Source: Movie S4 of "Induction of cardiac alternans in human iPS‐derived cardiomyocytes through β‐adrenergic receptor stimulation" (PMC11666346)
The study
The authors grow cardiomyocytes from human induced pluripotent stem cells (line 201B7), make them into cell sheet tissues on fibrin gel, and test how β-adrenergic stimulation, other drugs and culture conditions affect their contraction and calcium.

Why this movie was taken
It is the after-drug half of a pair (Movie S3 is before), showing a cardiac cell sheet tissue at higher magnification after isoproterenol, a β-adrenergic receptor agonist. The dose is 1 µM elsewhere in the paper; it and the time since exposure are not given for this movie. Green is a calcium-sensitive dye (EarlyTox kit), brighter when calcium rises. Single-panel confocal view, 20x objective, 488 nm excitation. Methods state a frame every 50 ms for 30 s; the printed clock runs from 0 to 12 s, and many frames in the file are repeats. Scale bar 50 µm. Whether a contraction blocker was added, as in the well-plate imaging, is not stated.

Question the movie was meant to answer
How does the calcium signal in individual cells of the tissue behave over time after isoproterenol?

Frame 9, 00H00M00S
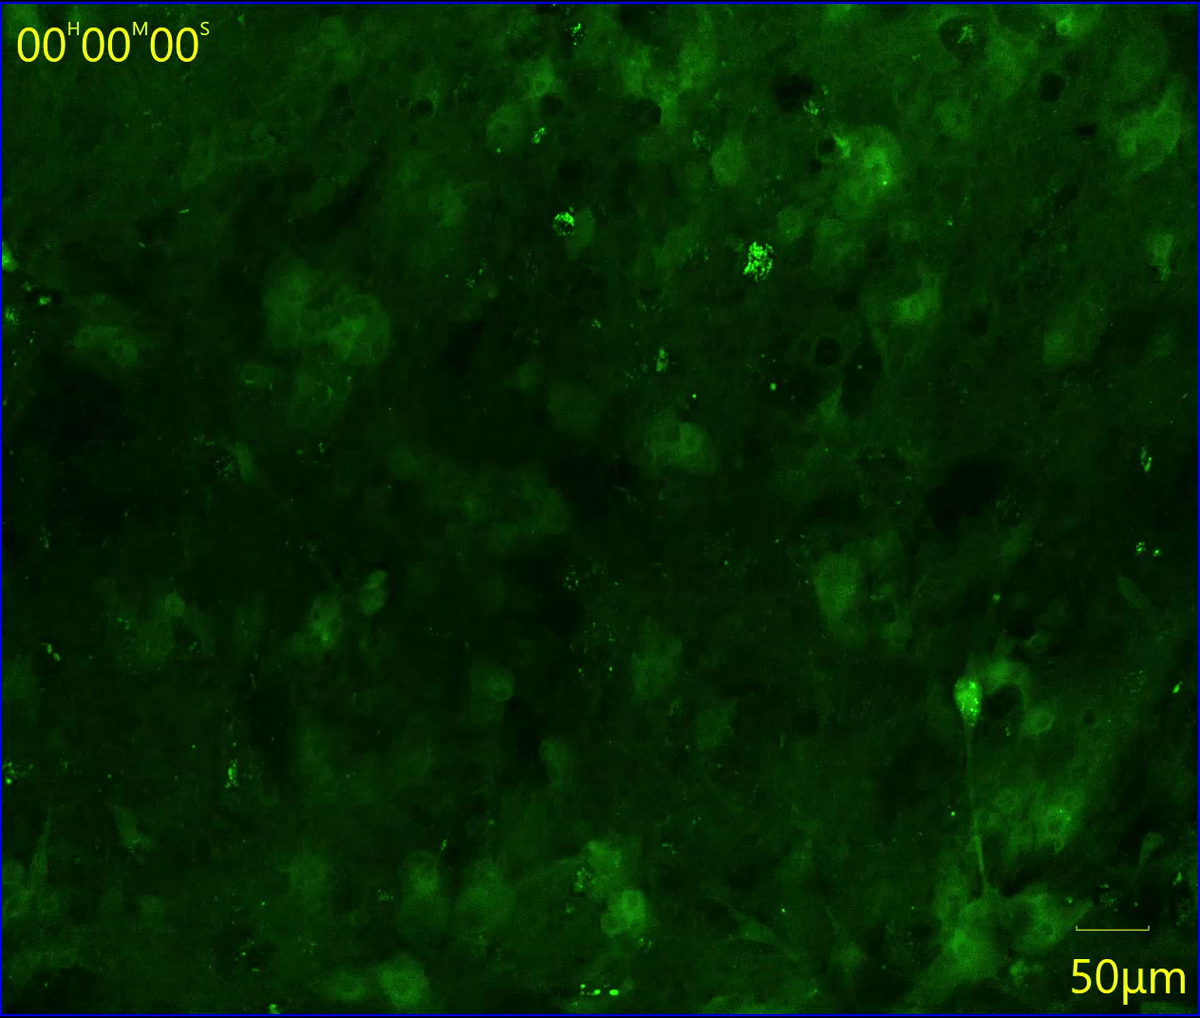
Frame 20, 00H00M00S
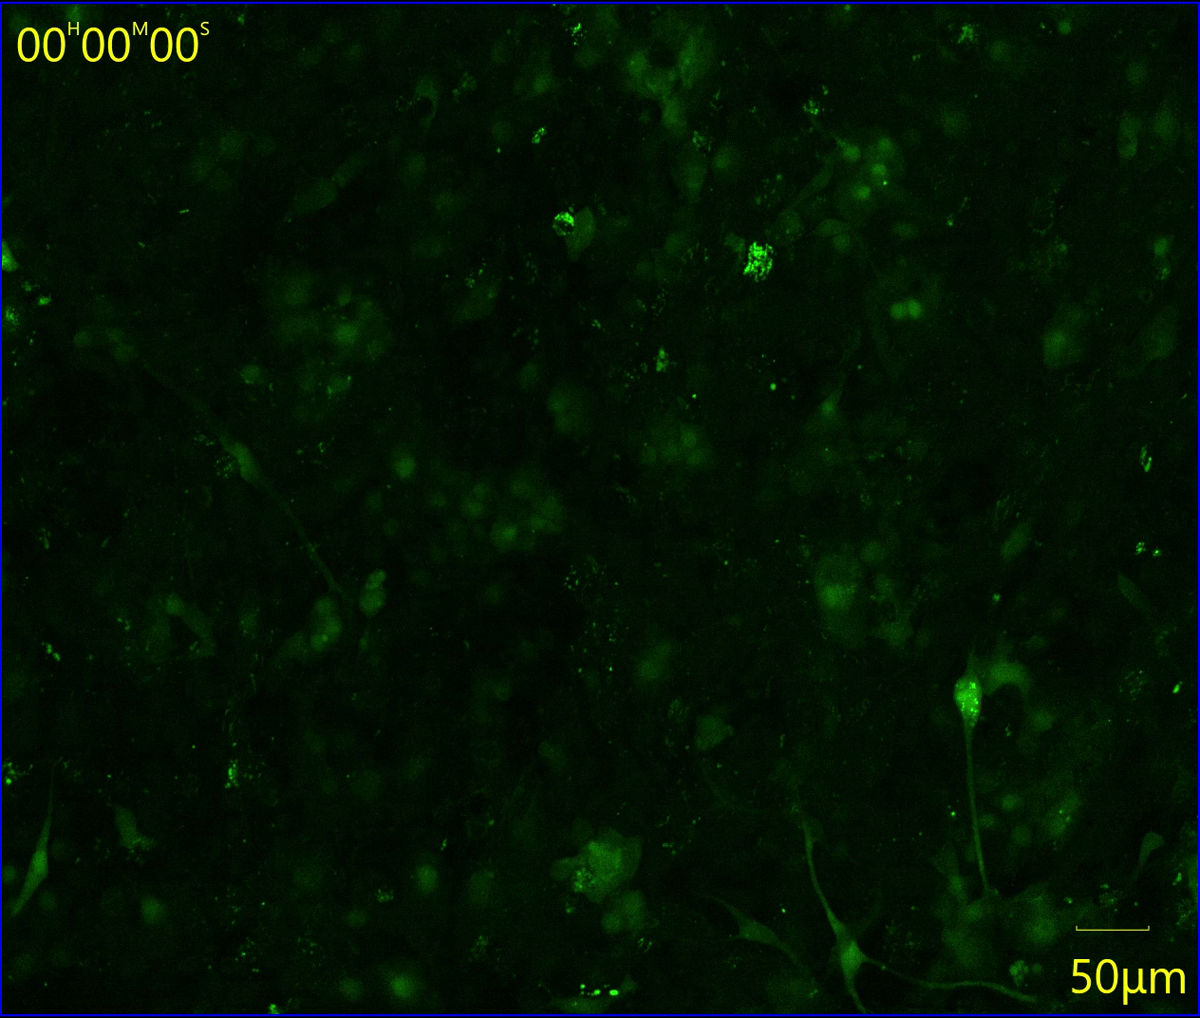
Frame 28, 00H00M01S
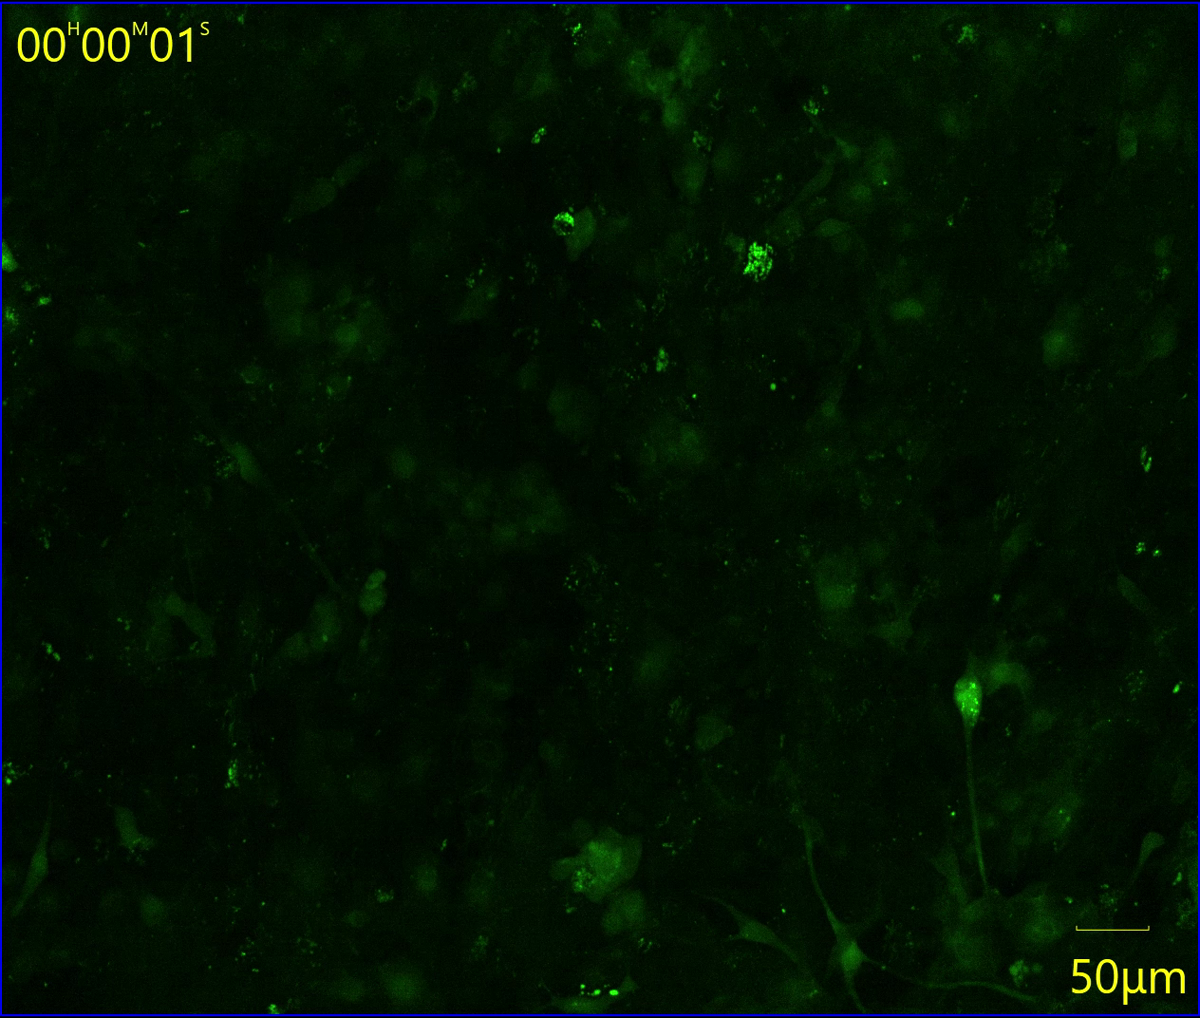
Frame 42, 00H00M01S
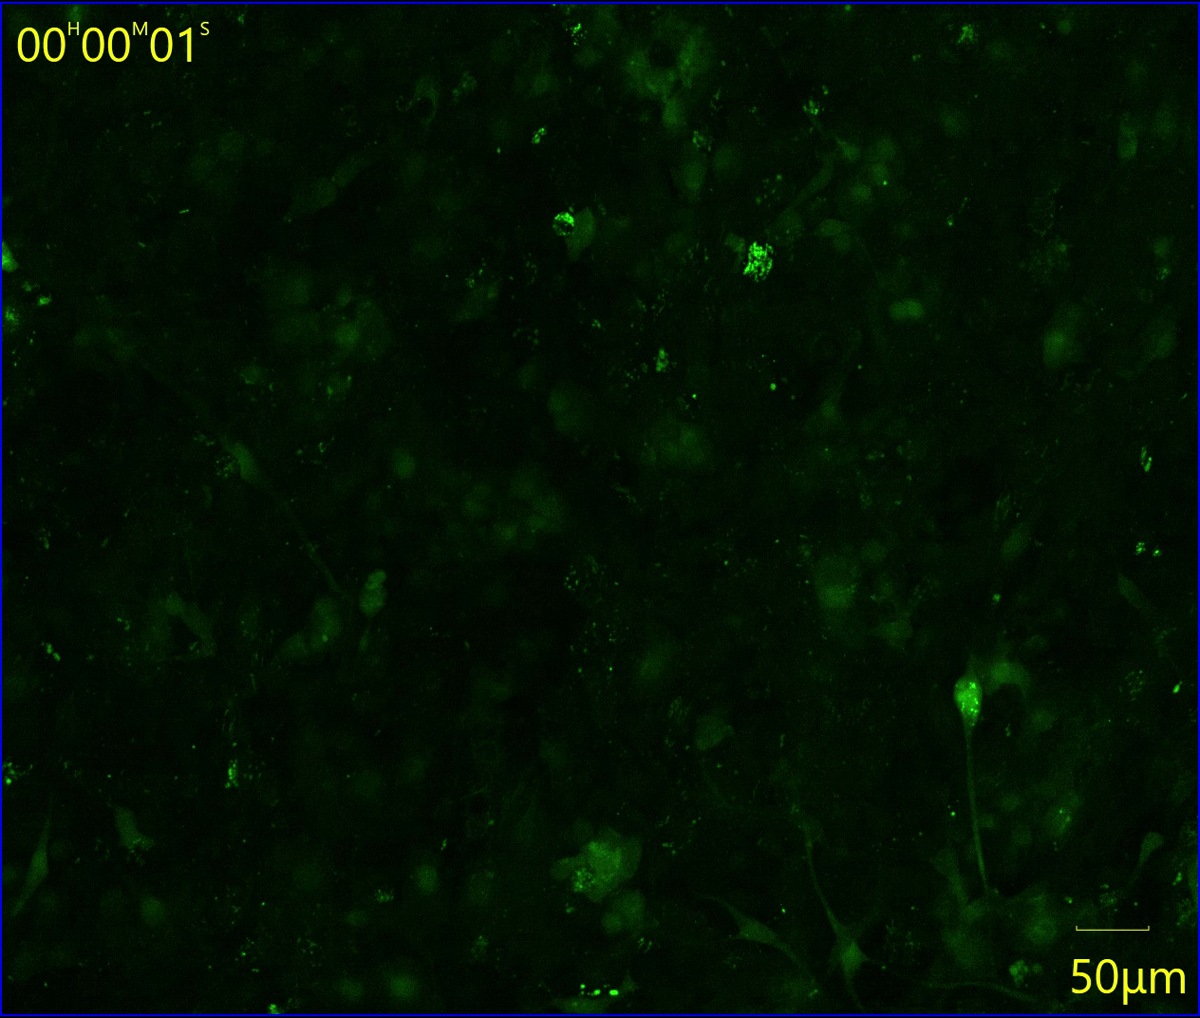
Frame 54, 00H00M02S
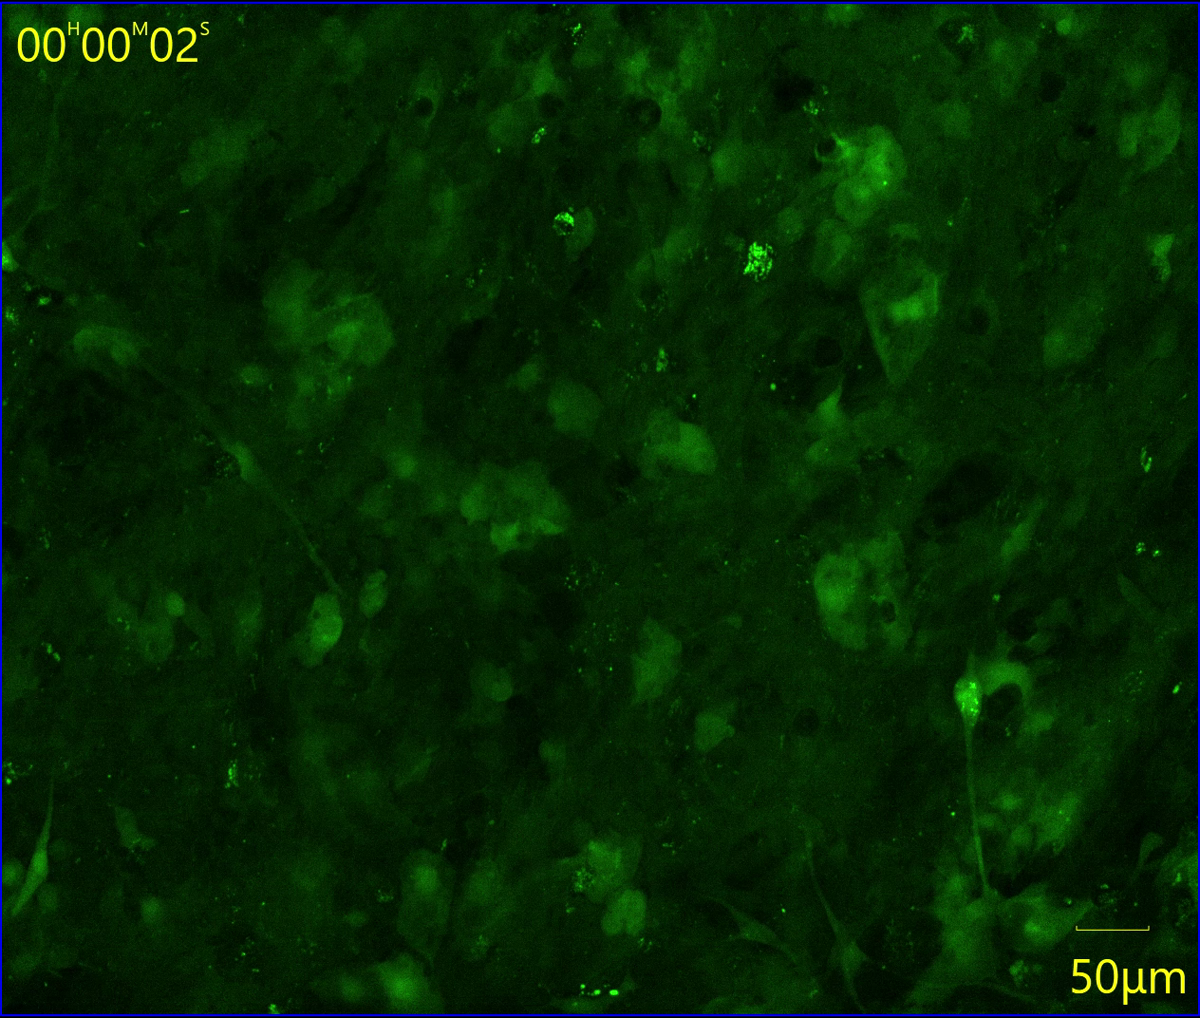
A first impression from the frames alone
Strict beat-to-beat alternation in which the taller calcium transient is the shorter one. Seen: the kymograph shows wide, dim beats alternating with narrow, bright beats without exception over 13 beats. Low beats fall to a plateau. Tall beats do not; the notes put them at about 1.5 times the height and about 0.25 s against 0.46 s. Known: alternans in which a large release shortens the action potential by inactivating L-type channels (negative calcium-to-voltage coupling) is described in other hearts. Inference: amplitude and duration are inversely linked here, so the sheet may be in a negatively coupled alternans state. Competing readings are alternating action-potential shapes imposed by voltage, or an EAD-like prolonged L-type phase on the low beats.

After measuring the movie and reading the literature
Weak calcium beats last longer than strong ones
In one sheet of human stem-cell heart muscle given an adrenaline-like drug, all 31 beats alternate between tall, brief calcium pulses and low pulses held on a plateau for about 0.17 s longer; an alternating electrical plateau is a likely but untested cause.

Voltage was not recorded, so the cause is untested. What is seen is firm for one sheet. Over 30 s, 31 of 31 beats alternate between a low, long calcium pulse and a tall, short one. The tall pulse is 1.54 times higher. At a fixed brightness just above rest the low pulse lasts 447 ms and the tall one 271 ms; above the plateau the order reverses. Of 3,866 active tiles, 99.6% alternate in height in the same phase; of 1,289 sampled, 99.8% alternate in width at quarter height, though 9.4% fail at half height. Motion, saturation and repeated frames do not explain it.

The shape matters. A low beat is a spike and then a plateau at about 58% of peak; 26% of tiles re-rise before it ends, 74% do not. Plateaus end within about 30 ms across most tiles, although background light shared between tiles may overstate this. Before the drug, in another field beating half as fast, every complete beat has a spike and plateau, so the tall, short beat looks like the altered one; this is not a same-cell comparison, and plateau ends are less synchronous there.

The paper already reports alternating calcium height, and in force (Fig 7, n=10) that small beats relax more slowly. It infers weaker SERCA uptake. My measurements split on that. Below 15 units the whole-field fall is equal or faster on low beats (48 vs 47 ms, then 34 vs 47 ms). At 18-9 units, and in 85% of 967 tiles, it is slower on low beats, but those windows overlap the plateau edge. A held plateau and re-rise are not what slowed uptake alone predicts; SERCA is not excluded.

My preferred reading is inference: release alternates, a large release shortens the electrical plateau, and a small one leaves it long. The pairing is known: wide action potentials go with small transients in rabbit atrial cells and short ones with large transients in NS5806-treated rabbit hearts. Steep restitution also fits the rest intervals (639 vs 516 ms); larger release after shorter rest, and force alternans at fixed pacing and at 12 beats/min, argue against it as sole driver.

Repetition is weak. In well-plate Movie S2, low beats are longer by only 13-22 ms at fixed level, about the scatter. Both before-drug movies lack alternation. What is left as new is a calcium counterpart to a published force relation in one sheet, with a shape that partly conflicts with its published explanation. Simultaneous voltage and calcium recording would decide.

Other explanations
1. Steep action-potential restitution: long low beats follow 639 ms rest, short tall beats 516 ms, apparent slope about 1.35, which fits. Against it as sole driver: larger release follows shorter rest; force alternans also occurs at fixed 1.5 Hz and persists, reduced, at 12 beats/min with ivabradine. About 15%.
2. Slower SERCA uptake on small beats (authors): for it, slower fall at 18-9 units and in 85% of tiles, and a lower steepest late fall (-9.3 vs -15.6 units/frame, taken at different levels); against it, equal or faster fall below 15 units, a held plateau, re-rises. About 12%; not excluded.
3. EAD-like L-type reactivation or second SR release on low beats: fits the 26% of tiles that re-rise; less so the 74% that do not. About 8%.
4. Other Ca-dependent repolarising currents (SK, Cl-) or Ito: untested; they would keep voltage alternation but change the link.
5. Artefact: shifts <=0.6 px, saturation <=0.03%, equal baselines, continuous clock. Debris brightness follows the tissue signal (r 0.84-0.98), so tiles contain some background from neighbours or out of focus, and local synchrony may be overstated. Dye nonlinearity may distort 1.54 but not create order reversal between fixed levels. <2% for the whole pattern.

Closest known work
NEAREST: PMC11666346 (source, opened): same preparation, inverse height-duration in force (n=10); differs in not measuring calcium duration. PMC10209431 (opened, passages): rabbit atrial myocytes; narrow action potential with large calcium transient, wide with small, in-phase in 244 of 303 clamp observations (81%); large transients said to shorten the AP via L-type inactivation. Same pairing; differs in species, pacing and direct voltage.
PMC6933003 (opened, passages): NS5806-treated rabbit hearts; short AP with large transient, also in spontaneous beating; verapamil restores concordance.
PMC5786340 (opened, passages): model definitions of positive and negative coupling.
PMC9061684 (opened, passages): AP and calcium alternans in patient iPSC-cardiomyocytes; pairing of height with duration not found in passages read.
PMC5655020, PMC8539281: search results only, not opened.
LEFT AS NEW: the calcium-side spike-plus-plateau shape of low beats in one isoproterenol-treated human sheet, and its partial conflict with the SERCA explanation.

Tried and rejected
Half-width alone fails in 9.4% of tiles; in the 258 sampled tiles with ratio <1.2, width at 25% still alternates (8.7 vs 4.5 frames). Fractional widths are partly circular, so fixed levels were used. The S2 tile correlation of -0.71 is also partly circular and is not used as evidence. Per-tile decay came out against equal decay and is reported. Motion, saturation, repeated frames rejected for S4. S5 brightness gave no beat signal. Eight literature searches in all; the last three listed no hiPSC-CM paper with this pairing except the source; the index is partial.

